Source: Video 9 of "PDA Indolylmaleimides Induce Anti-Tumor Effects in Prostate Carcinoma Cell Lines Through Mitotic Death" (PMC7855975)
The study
The authors compare two synthetic indolylmaleimide compounds, PDA-66 and PDA-377, on two human prostate carcinoma cell lines (PC-3 and LNCaP) and one canine line (CT1258), using live imaging and other cell assays.

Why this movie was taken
It is one of a set of 15 movies covering the three lines with 5 or 10 µM of either compound, or with DMSO solvent as control. The file carries no label for line or treatment. From the probable file order it is most likely CT1258 cells with 10 µM PDA-66, but this is unsure; another line, compound or dose is possible. Cells were seeded in a 96-well plate one day before treatment. Single panel, greyscale microscope images; no fluorescent marker is described for the live imaging. One image every 15 min for 72 h; the clock at top right runs from zero to 3 days. Scale bar 250 µm.

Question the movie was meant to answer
Do the number, shape, attachment and division of the cells change over 72 h in this condition, and if so how and when?

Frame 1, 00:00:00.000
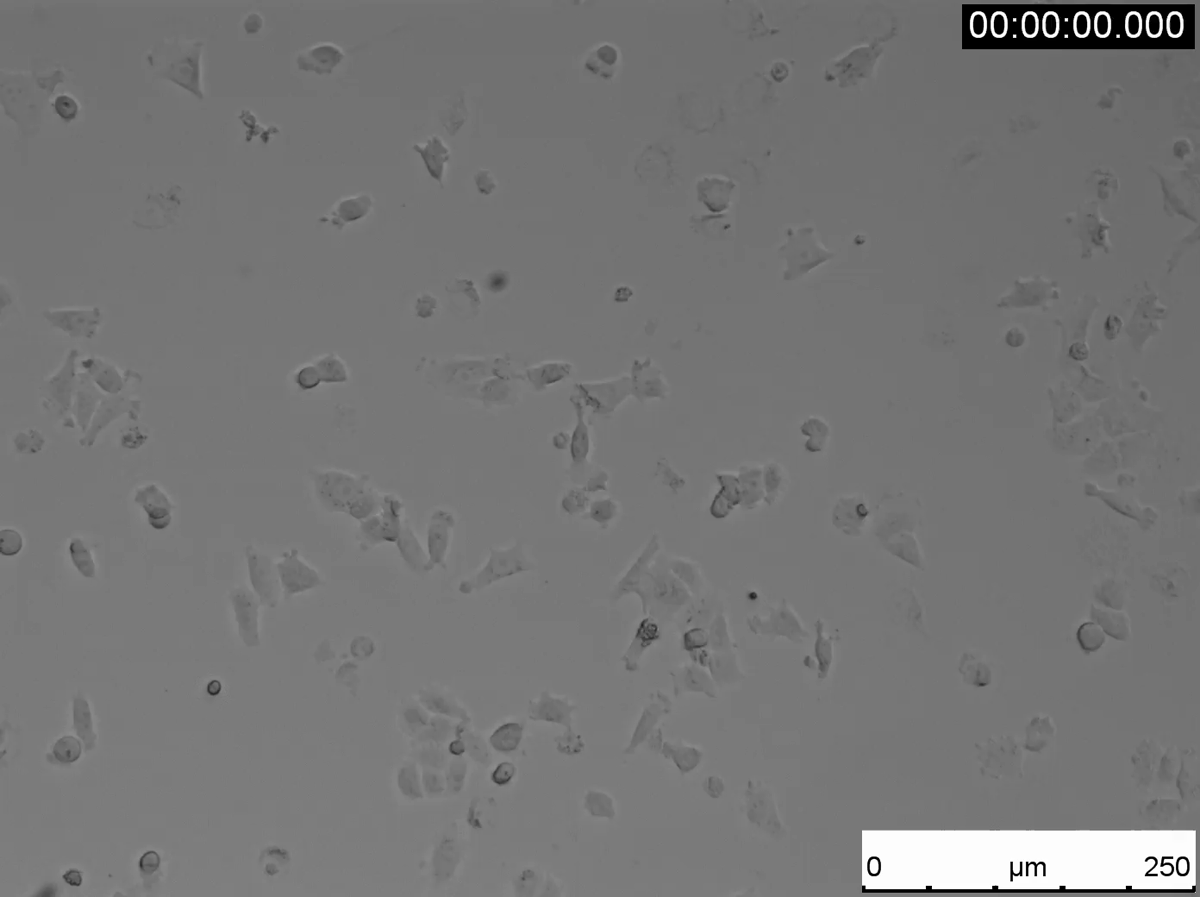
These are carcinoma cells of prostate origin, probably the canine line CT1258, growing on plastic about a day after seeding. Such cells normally grip the substrate through integrin adhesions, spread by pushing out actin-rich lamellae, and multiply into islands held together by cell-cell contacts. To divide, they loosen their adhesions, round up around a microtubule spindle, split, and flatten again, usually within an hour or two. Indolylmaleimides were developed as kinase inhibitors, and PDA-66 has also been reported to disturb microtubules, so the treatment, if this is not the solvent control, could strike spindle, shape and survival together. The 72 h recording tests whether rounded cells complete division and re-spread, or stall, detach and die.

At time zero the culture is established but sparse. Many cells are well spread, thin polygons or spindles with pointed protrusions, alone or in small islands, leaving most of the substrate free for growth. Others are compact and rounded, and the label-free contrast cannot separate mitotic cells from poorly attached or dying ones. One two-lobed cell in the close-up may be finishing division, or may be two touching cells. Small, dark or granular bodies suggest some death already, so this is the baseline for later loss.

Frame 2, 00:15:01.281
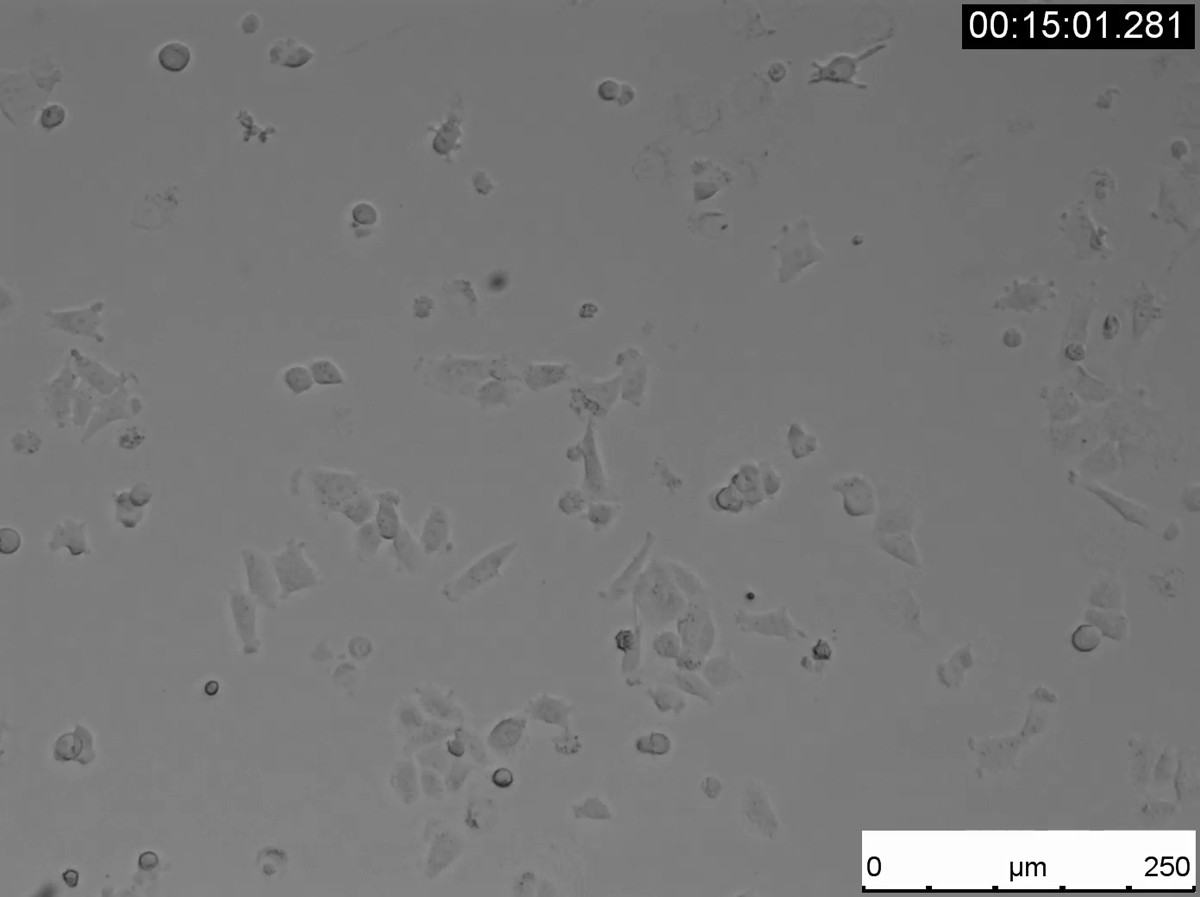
Cells are remodelling adhesions and cortex in both directions within a quarter of an hour, too fast for growth and most likely driven by actomyosin contraction and actin protrusion. Near the upper left edge, a broadly spread angular cell appears to have let go of the substrate and become a smooth sphere, consistent with entry into mitosis, although drug-induced retraction would look the same so early. In the close-up, a spindle-shaped cell has collapsed into a dark, knobbly body beside smaller pieces, suggesting blebbing and possibly apoptosis.

Other cells still hold or extend their grip: one left of the central island has straightened into a longer spindle, and the island remains attached, with several flat cells. The earlier two-lobed cell is now angular with unequal lobes, which weakens the idea that it was finishing division. With rounding and spreading side by side and no clear change in cell number, no treatment effect can be assigned yet.

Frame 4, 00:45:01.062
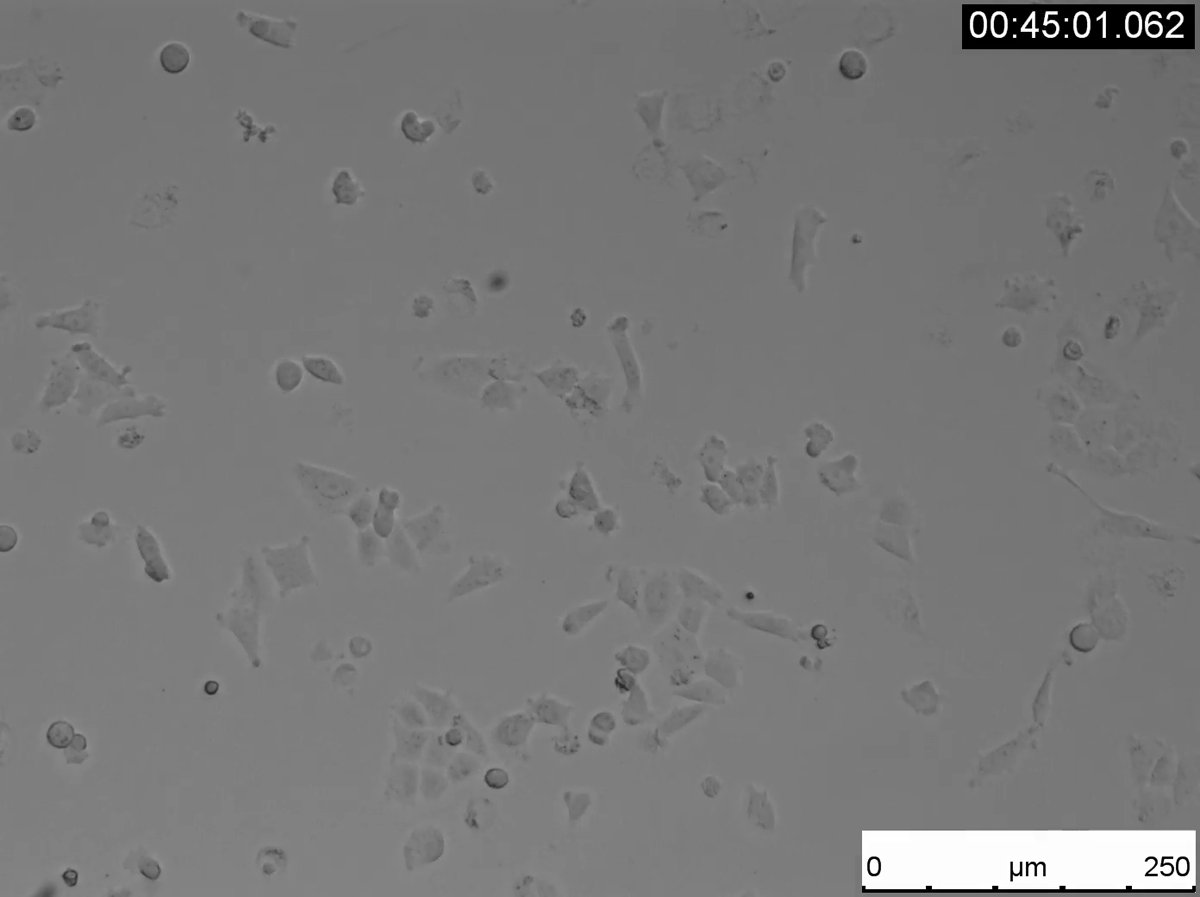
The cells are still motile and adhesive, and several that had been compact now regrip the plastic. Right of centre, a tight clump of overlapping rounded cells opens into a row of flatter, angular cells, most of it within the first 15 minutes. Near the top, a small rounded cell re-spreads into a triangle. So rounding here is often reversible, probably reflecting shifts between cortical contraction and actin-driven spreading at new adhesions.

At the right edge, a spindle cell has stretched out a long, thin trailing process, so cell polarity and cytoskeletal support are still working. The central island loosens as its left-hand spindle cell pulls away into a tadpole shape, which fits ordinary migration.

In the opposite direction, a branched cell at upper right becomes a smooth sphere by 30 minutes and remains one, consistent with mitotic entry or retraction. The dark, knobbly body beside the island breaks into smaller beads, strengthening the case for apoptosis. No division is clearly completed, but the interval is too short to call arrest.

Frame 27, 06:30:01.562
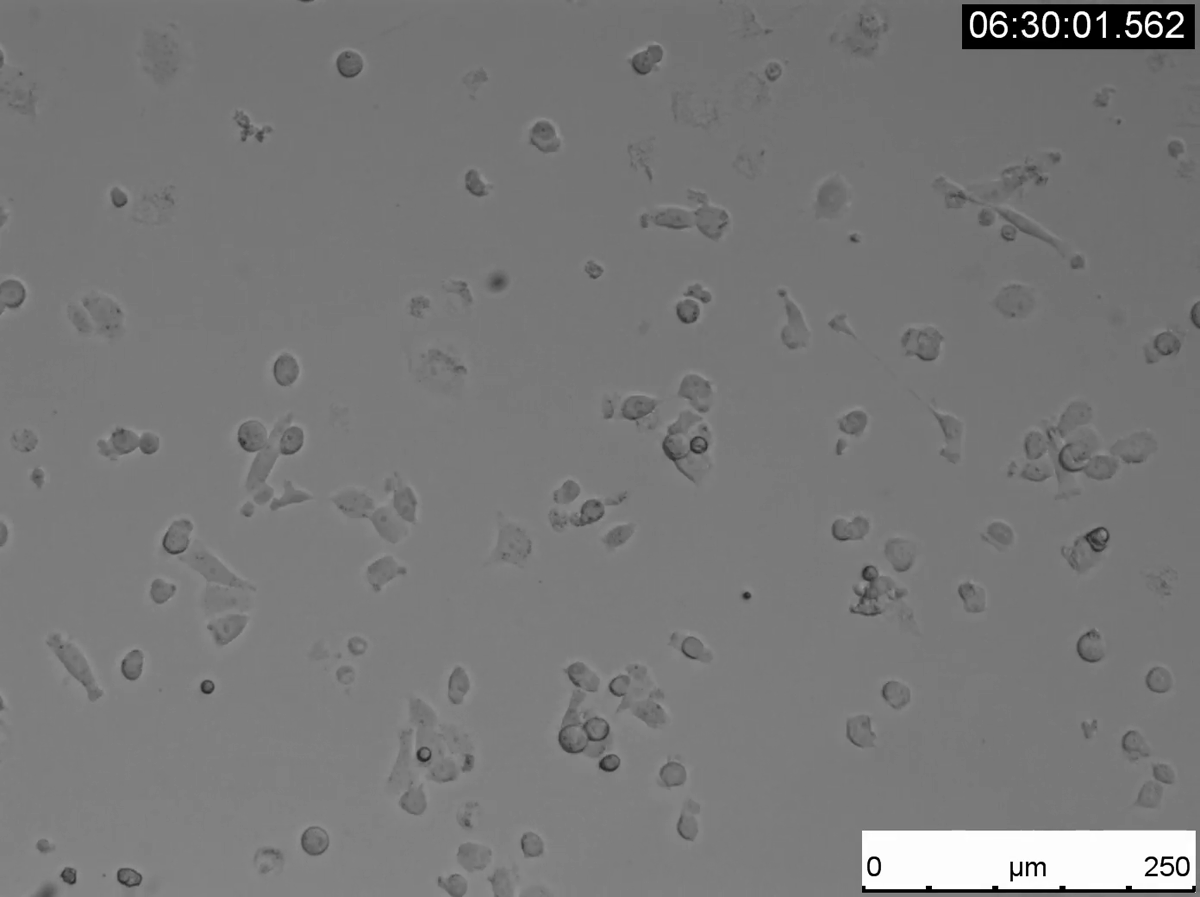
The population becomes more compact: by about three and a half hours the central island has dispersed, and many cells sit as rounded bodies, alone or in small clumps. This need not be a drug effect, since a sister movie of the set in which cells go on to multiply shows similar early compaction. A few elongated cells, one drawing out a long, thin thread, show that motility persists.

Prolonged rounding without division is the more telling sign. The sphere near the upper left edge stays smooth from 00:15 to 03:00, then buckles into lobes within 15 minutes, contracts to a small dark core on a faint margin, and by 05:00 is one pale, flat patch. The sphere at upper right does much the same: round from 00:30, it becomes briefly two-lobed at 04:00, contorts, and flattens as one body by about 05:15. A third, below it, is round from 02:00, indents at 06:00 and is flattening by 06:30. None leaves two daughters. Three to four hours of rounding, then a burst of cortical contraction and re-spreading as one cell, fits mitotic arrest followed by exit with failed cleavage, though chromosomes are not visible and death of a flattened patch is possible.

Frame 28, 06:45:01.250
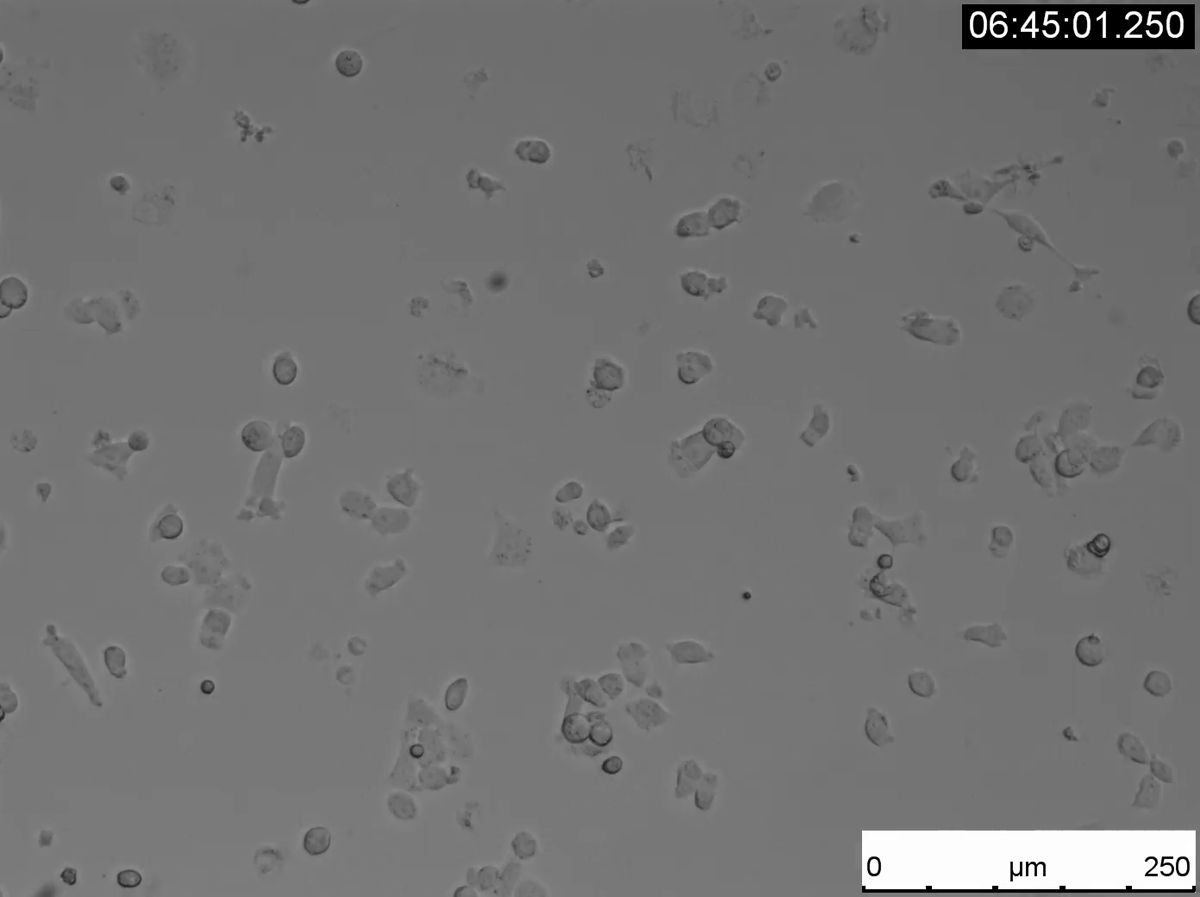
Most compact cells are still alive and motile, with working actin: within 15 minutes many shift by about a cell width and change shape. Right of centre, one flattens into an angular, two-cornered form beside a lobed neighbour. Below, a round-bodied cell becomes a flat spindle, while the threaded cell loses its process and probably pulls back into a compact body. Compact shape in these cells is therefore often temporary, and fast protrusion and retraction suggests weak, short-lived adhesions, with microtubule disturbance possible but unproven.

The smooth spheres behave differently. Several hold both shape and place, including the pair in the lower central cluster, and none visibly splits, so mitotic arrest remains plausible for them. Two cells lying side by side low in the centre probably came together from separate positions rather than dividing. The pale, flat cell at upper right, which was a smooth sphere for almost four hours before 06:00, widens its thin margin as a single body, so it re-attaches and spreads rather than lysing.

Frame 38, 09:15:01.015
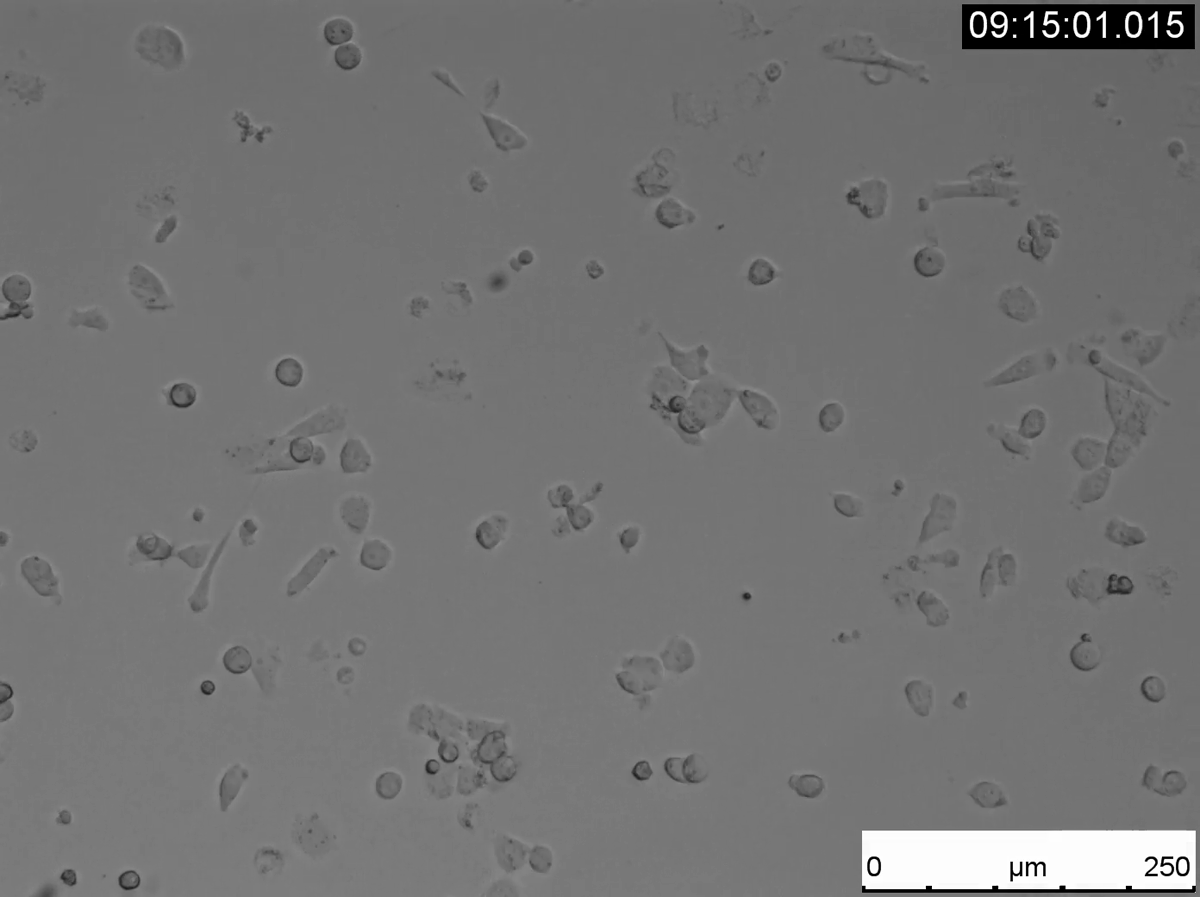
Most of these cells remain alive and keep cycling between contraction and spreading, so actomyosin and new adhesions still work. A flat, granular cell left of centre stays spread until eight o'clock, pulls in to a narrow, tapered body within 15 minutes and is compact by 09:15. Meanwhile, cells right of centre gather into a tight clump that reopens as broad, angular cells, and long spindles form elsewhere. Compact shape is therefore not a one-way collapse.

Division still appears to fail or lag. The sphere left of centre stays round for about two hours and another at lower right for about three, neither splitting, which fits mitotic arrest, though poor attachment is possible. The touching pair at the top is not a division: a second round cell arrives beside the first. The lower central spheres move together into a neighbouring cluster, probably carried by crawling cells. One granular patch at the upper left edge stays fixed, consistent with a dead remnant.

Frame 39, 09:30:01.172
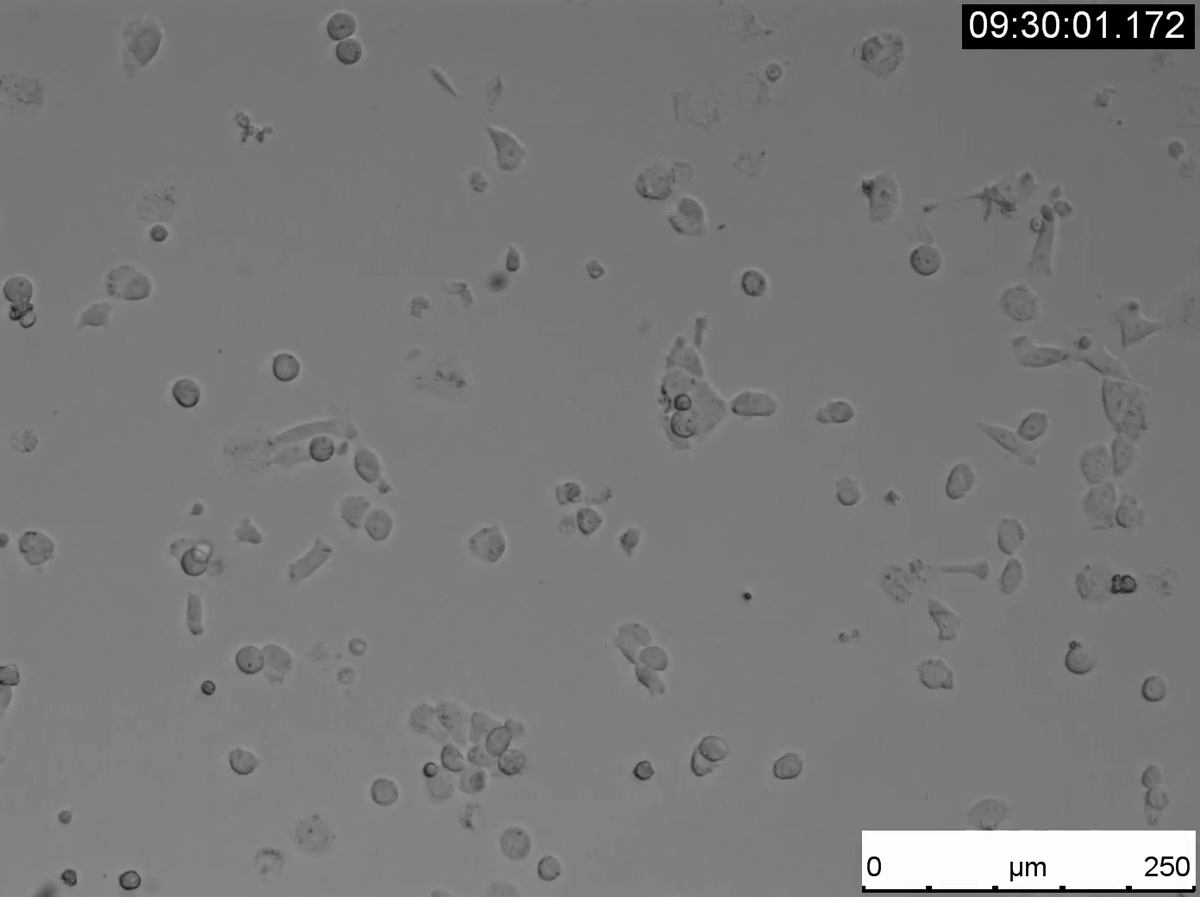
The cells keep switching quickly between extended and compact shapes, now mostly toward contraction. In the close-up, the tadpole-shaped cell loses its long trailing process while its body barely moves, leaving a short rod. A spindle cell below it rounds up, as does the long cell near the top right. Actomyosin is probably pulling processes in as their rear adhesions release, and disturbed microtubules could add to this, though ordinary migration would look similar. Adhesion is not generally lost: the large flat cell in the central cluster stays spread, and a faint flat cell beside a sphere draws its thin margin into a fuller body, so it is alive.

The spheres left of centre and at lower right still do not split, extending their probable delay. Two flat cells in the close-up become neighbours by moving together, not by dividing. Below the centre, two bodies now appear as three; this could be a division, but an overlapped cell coming into view is equally possible.

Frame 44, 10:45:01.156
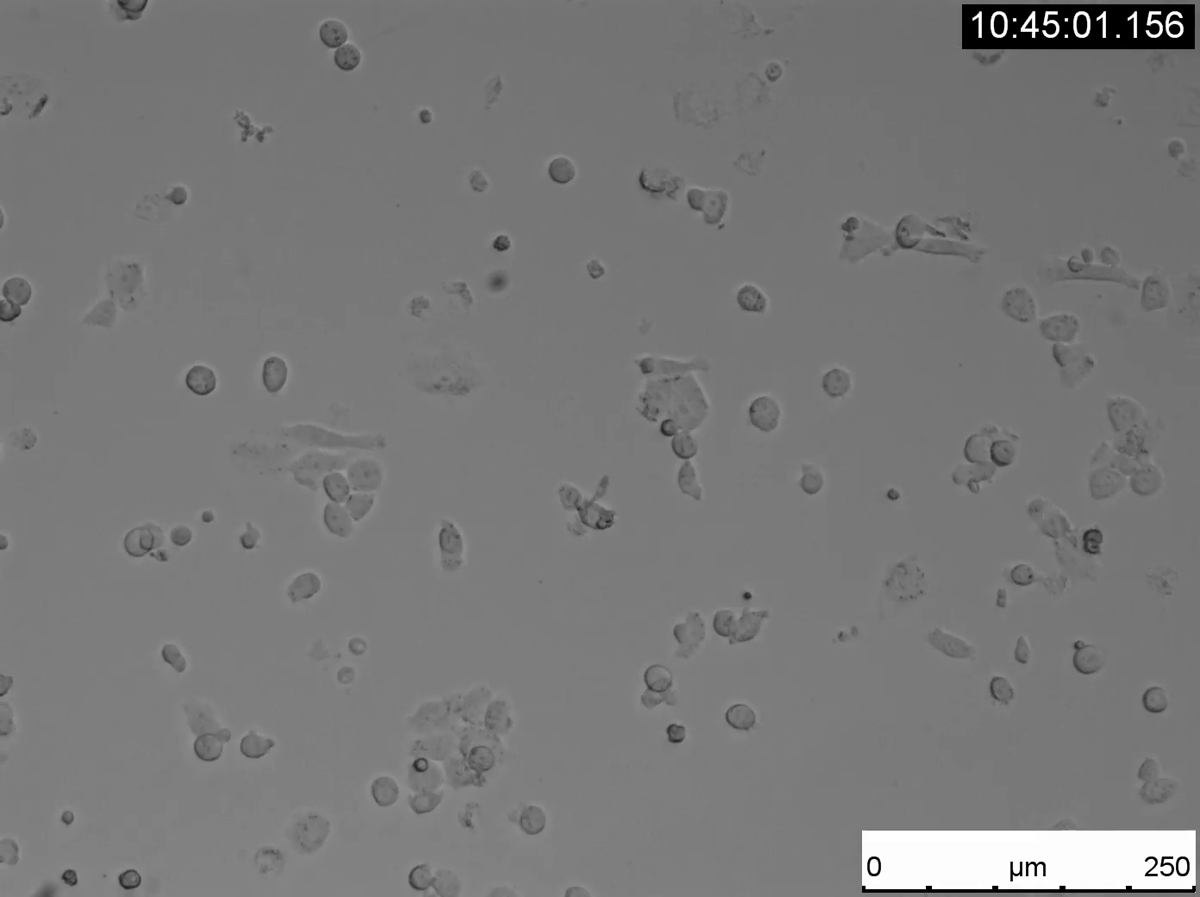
Contraction and aggregation now outweigh spreading, but the cells keep both abilities. Two oval cells beside the central flat cell round up, and a tapered cell near the top contracts into a smooth sphere within 30 minutes and stays round; mitotic entry or drug-induced retraction could explain this. Right of centre, separate spindle and round cells crawl together by 10:15 and stay clumped, so this cluster did not arise by division. Other cells still spread quickly: at upper right, one stretches into a long, flat form in the last 15 minutes, and a neighbour opens a broad lamella. Adhesion and actin protrusion are therefore unstable rather than lost.

No sphere visibly divides. The lower-right one still fits arrest, but one of the two round cells left of centre becomes lobed and angular, then round again, so persistent roundness at sampled times overstated the evidence for arrest there. At the upper left, a flat cell crawls to the field's edge, so fewer visible cells need not mean death.

